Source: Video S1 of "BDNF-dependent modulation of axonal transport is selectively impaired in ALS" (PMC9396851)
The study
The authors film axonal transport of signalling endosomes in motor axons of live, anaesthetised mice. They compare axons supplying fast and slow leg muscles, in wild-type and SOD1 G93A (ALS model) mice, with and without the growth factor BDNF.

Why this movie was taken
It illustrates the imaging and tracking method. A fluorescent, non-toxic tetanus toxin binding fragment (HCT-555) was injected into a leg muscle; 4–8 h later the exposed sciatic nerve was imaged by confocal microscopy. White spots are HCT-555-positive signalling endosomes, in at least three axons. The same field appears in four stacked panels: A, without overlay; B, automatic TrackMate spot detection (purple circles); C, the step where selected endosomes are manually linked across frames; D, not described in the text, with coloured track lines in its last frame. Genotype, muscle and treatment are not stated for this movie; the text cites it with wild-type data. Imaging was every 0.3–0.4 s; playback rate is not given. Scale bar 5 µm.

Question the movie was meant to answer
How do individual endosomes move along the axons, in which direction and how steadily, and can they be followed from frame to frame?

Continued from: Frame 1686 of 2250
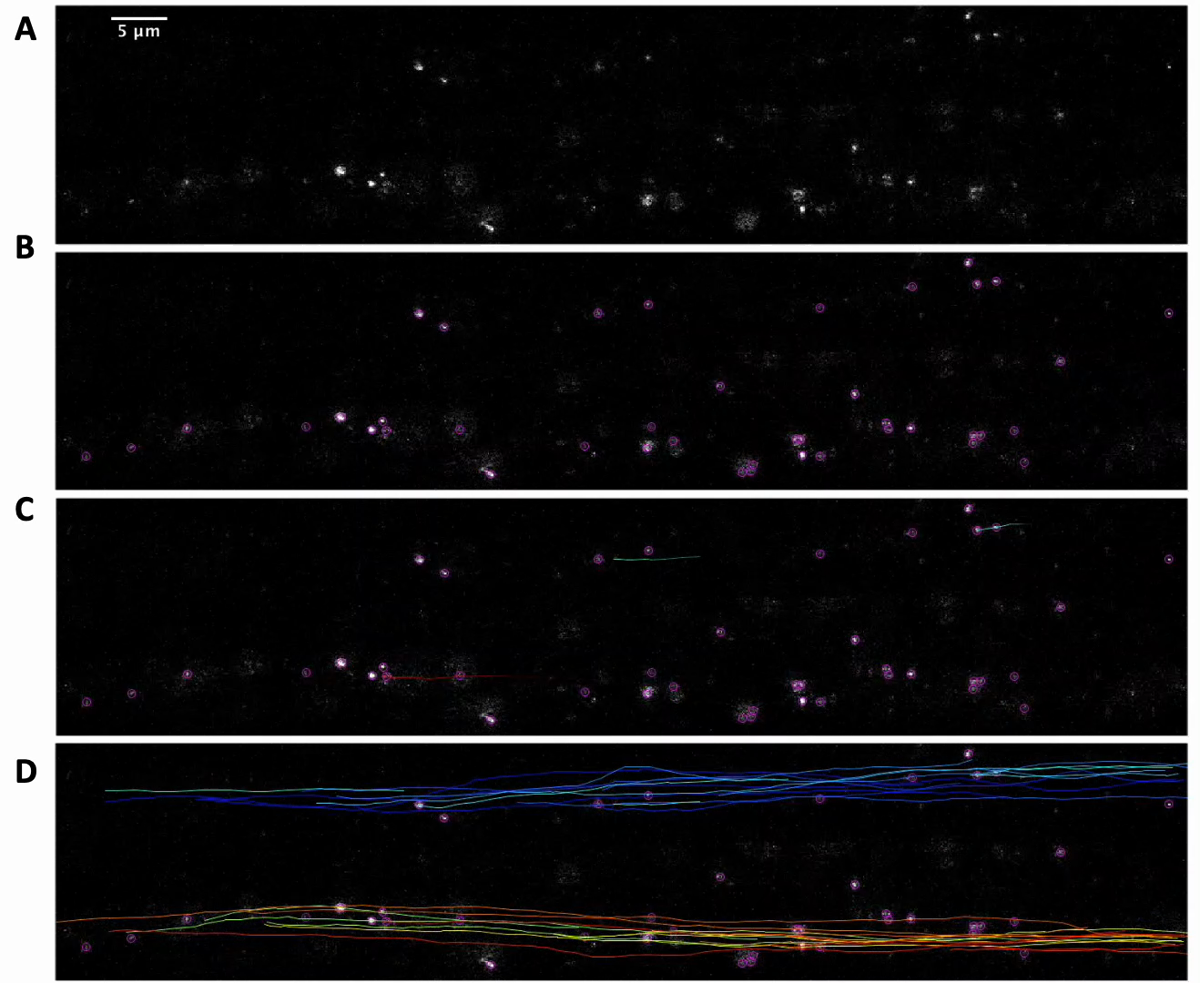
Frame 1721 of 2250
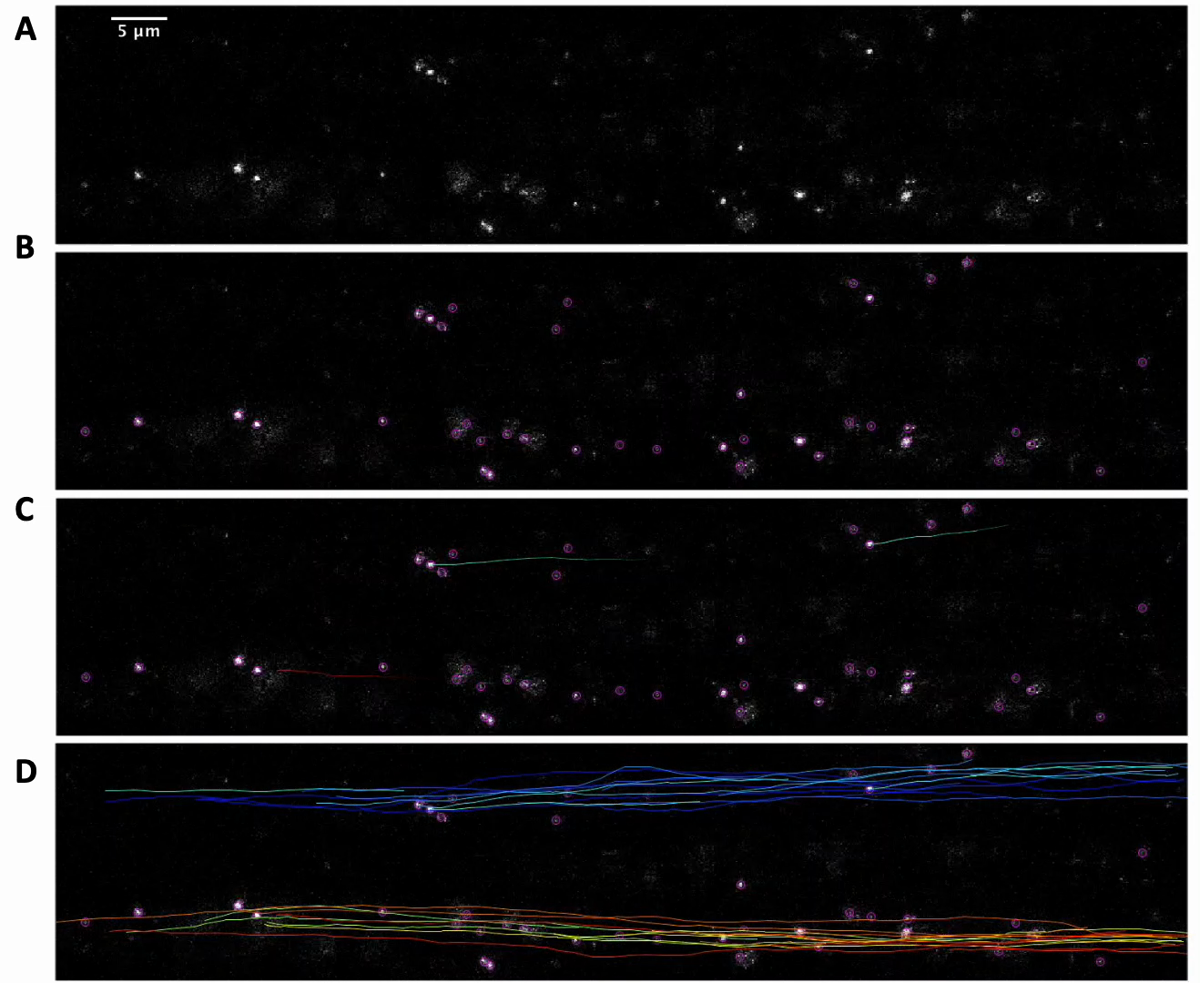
Signalling endosomes keep advancing toward the presumed cell body, and in the lower band two show clear pause-and-go behaviour. One bright cargo holds for about half the interval, then advances about 6 µm; another runs nearly 3 µm from beside the bright fixed spot, almost halts, then covers about 4 µm more. Both hold while neighbours run, so these are probably real pauses, perhaps from dynein disengaging and rebinding, though motors are unlabelled.

The lower-band, upper-band and middle-strip runners cover about 10, 15 and 10 µm and share the same small and large steps. Their motors are not synchronised: each captured image lasts about three movie frames, so successive samples span different numbers of images. Taken image by image these runs are much steadier, whereas the two pauses remain.

Near the muscle side, the slowed upper-band endosome regains pace, covering about 10 µm and closing to within 2 µm of a slower cargo ahead as its follower drops back. Any shared obstacle there was temporary. The other linked upper-band cargo arrives about 1 µm behind the long-halted endosome, setting up a test of whether that site stops others.

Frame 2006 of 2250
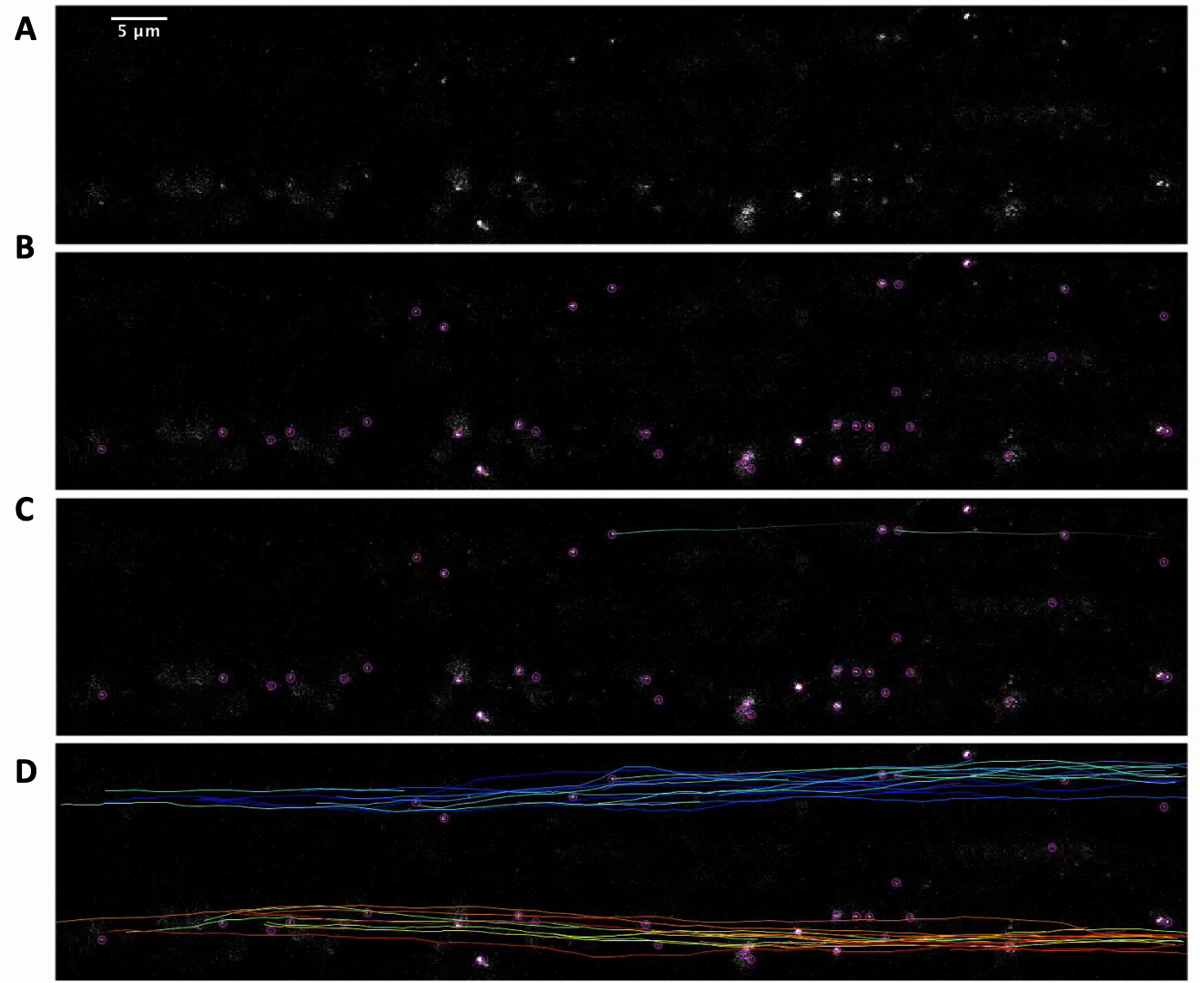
Signalling endosomes answer the upper-band test: the long halt is neither a roadblock nor permanent. The linked cargo passes the halted endosome, runs about 24 µm, then exits at the presumed cell-body end. The halted endosome still sits there after that passage, but then leaves; spots about 8 and then 13 µm onward fit it resuming in the original direction. Dynein re-engagement or tether release could explain this, though neither is labelled. A fainter endosome later occupies almost the same site for the last two samples, so a local feature that sometimes holds cargo becomes more plausible.

Two newly linked upper-band endosomes each cover about 18 µm in the final step. The follower draws within about 1.5 µm of an unlinked, slower cargo, so their speeds differ within one strip.

In the lower band, three endosomes stay parked within about 3 µm, near the long-parked bright one. Neighbouring spots keep changing position, so transport there is probably held locally rather than stopped.

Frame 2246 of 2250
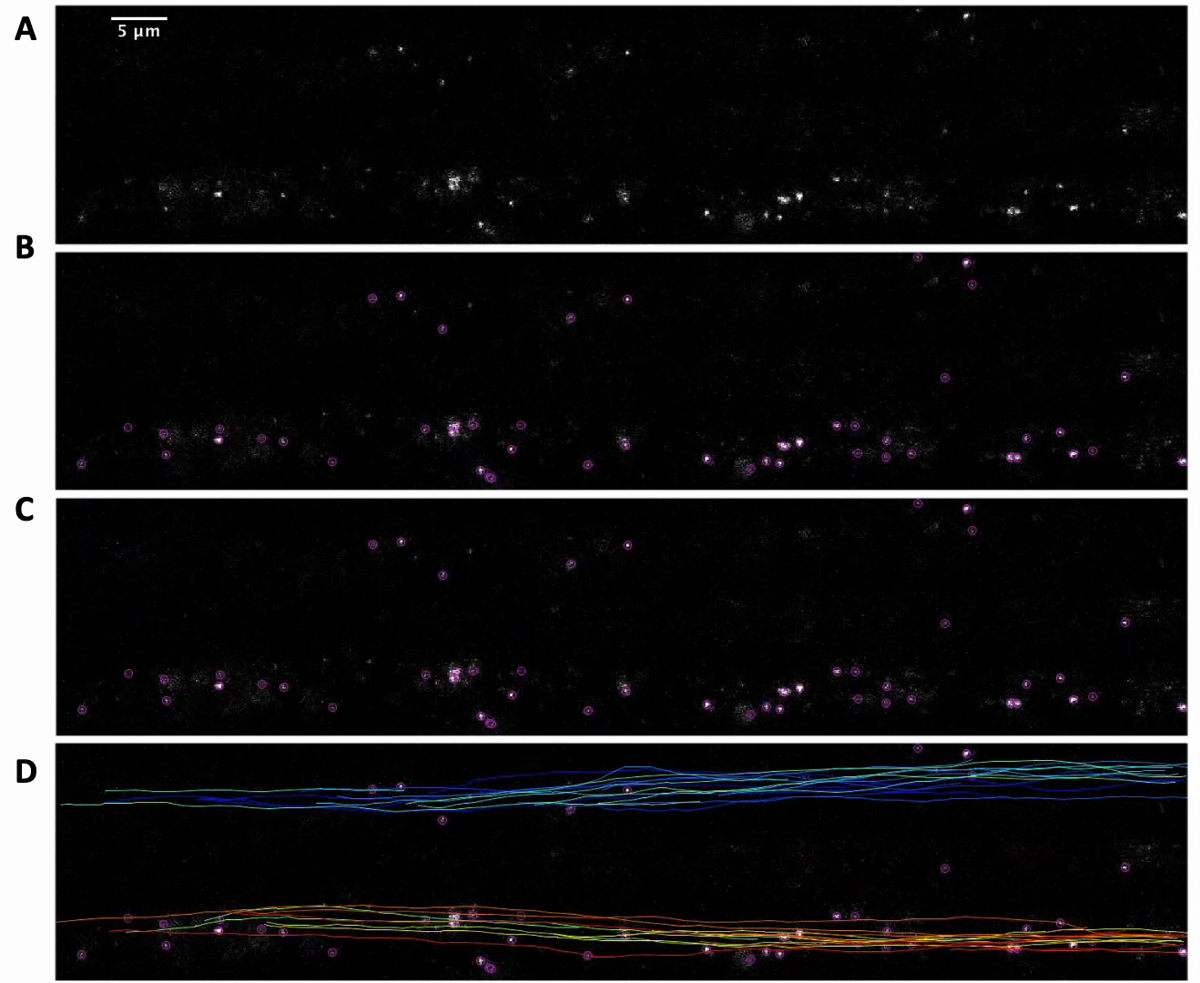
Signalling endosome traffic stays strongest in the lower band, where detections rise from about 23 to 36 (hazy spots included) while the upper band stays near eight to eleven. Two bright lower-band endosomes advance about 16 µm together, keeping roughly 1.6 µm apart, which suggests shared or neighbouring microtubules. The long-parked bright cargo and two of the three beside it never move, and the third only shifts to and fro by about 1 µm, so local holding persists amid traffic.

In the upper band, the linked follower covers about 30 µm with brief slowdowns before its link ends. The leader runs about 19 µm until its link ends just past the earlier halt site. The fainter spot at that site stays there nearly throughout, dimming late but not moving, while other cargo passes. A second long stay within a few tenths of a micrometre of the first makes a local hold there more plausible, though two cases could still be coincidence.

The collected tracks form two long bundles whose paths cross, fitting several microtubules or overlapping axons per band. They support sustained, probably dynein-driven retrograde transport, but omit the middle strip and hide pauses and backward movement.

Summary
Motor terminals in muscle internalise HCT into signalling endosomes, which, from other work, dynein carries along microtubules to the spinal cord. In this living nerve, cargo already fills two bands at frame 1. Linked endosomes then run toward one end, presumably the cell body, many crossing tens of micrometres with slowdowns and halts. Against this flow, a faint lower-band endosome moves about 8 µm toward the presumed muscle end (about 245–357), and a hazy body goes about 3.5 µm that way and returns (about 989–1029). Traffic thins by 736, a file enters the middle strip by 871, and the lower band dominates from about 1096. The recording abruptly brightens about twofold near 863, so detection counts cannot be compared across that point. Around 1271–1371 several endosomes stop, one slips back about 1.5 µm, and some later resume while neighbours pass. Long runs continue at 1556–2246 beside parked cargo. Fixed spots shift together by only about 1 µm, so nerve drift cannot explain the runs. Each captured image seems to last three movie frames, so at 0.3–0.4 s per image the movie spans about 4–5 min and steady fast runners, near 1 µm per image, travel at roughly 2.5–3.4 µm/s.

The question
The movie answers it largely. Direction is clear: linked endosomes move one way (286–2246), apart from small slips, but a few unlinked bodies reverse, so transport is strongly biased rather than strictly one-way. Calling it retrograde is an inference from HCT uptake in muscle; other in vivo work also reports some anterograde HCT endosomes [PMC7116510]. Steadiness varies: some runs are nearly even (1371–1505), whereas others pause and resume (496–736, 1296–1371, 1721). Pauses beside moving neighbours are convincing; step changes shared across strips come from sampling the held images. Many separated endosomes can be followed, but crowding, contact and focus loss end or confuse links. Tracks were selected and omit the middle strip, so pause fractions and population speeds remain unknown.

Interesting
1. Endosomes pass parked cargo, and two in turn stay for long at one upper-band site (1498–1797 and about 1921–2246). Microtubule ends or tethers could hold cargo; at nodes of Ranvier, HCT endosomes slow, pause more and accumulate on the distal side [PMC11544082], but no node is labelled here. Passing is well supported; a special site is only moderately likely. Mapping pauses against chance, with labelled nodes and microtubules, would test it.

2. A few HCT spots stay fixed almost throughout, one bright in the lower band (1–2246), and a few bodies move backward. Fixed spots could be lysosomal, tethered or outside the axon; backward ones could be kinesin-driven or recoiling. The movements are certain, their causes unknown. Lysosomal, axonal and Schwann-cell markers, and acute dynein or kinesin inhibition, would help.

3. Cargo arrives unevenly, including a file of about six endosomes behind a brighter one (871). Terminals may release endosomes in bursts, or a queue may form behind slower cargo. Some of the file is visible before the recording brightens, but its apparent size is inflated. Longer volumetric imaging at constant settings, comparing arrival intervals with random arrival while filming terminals, could separate these explanations.

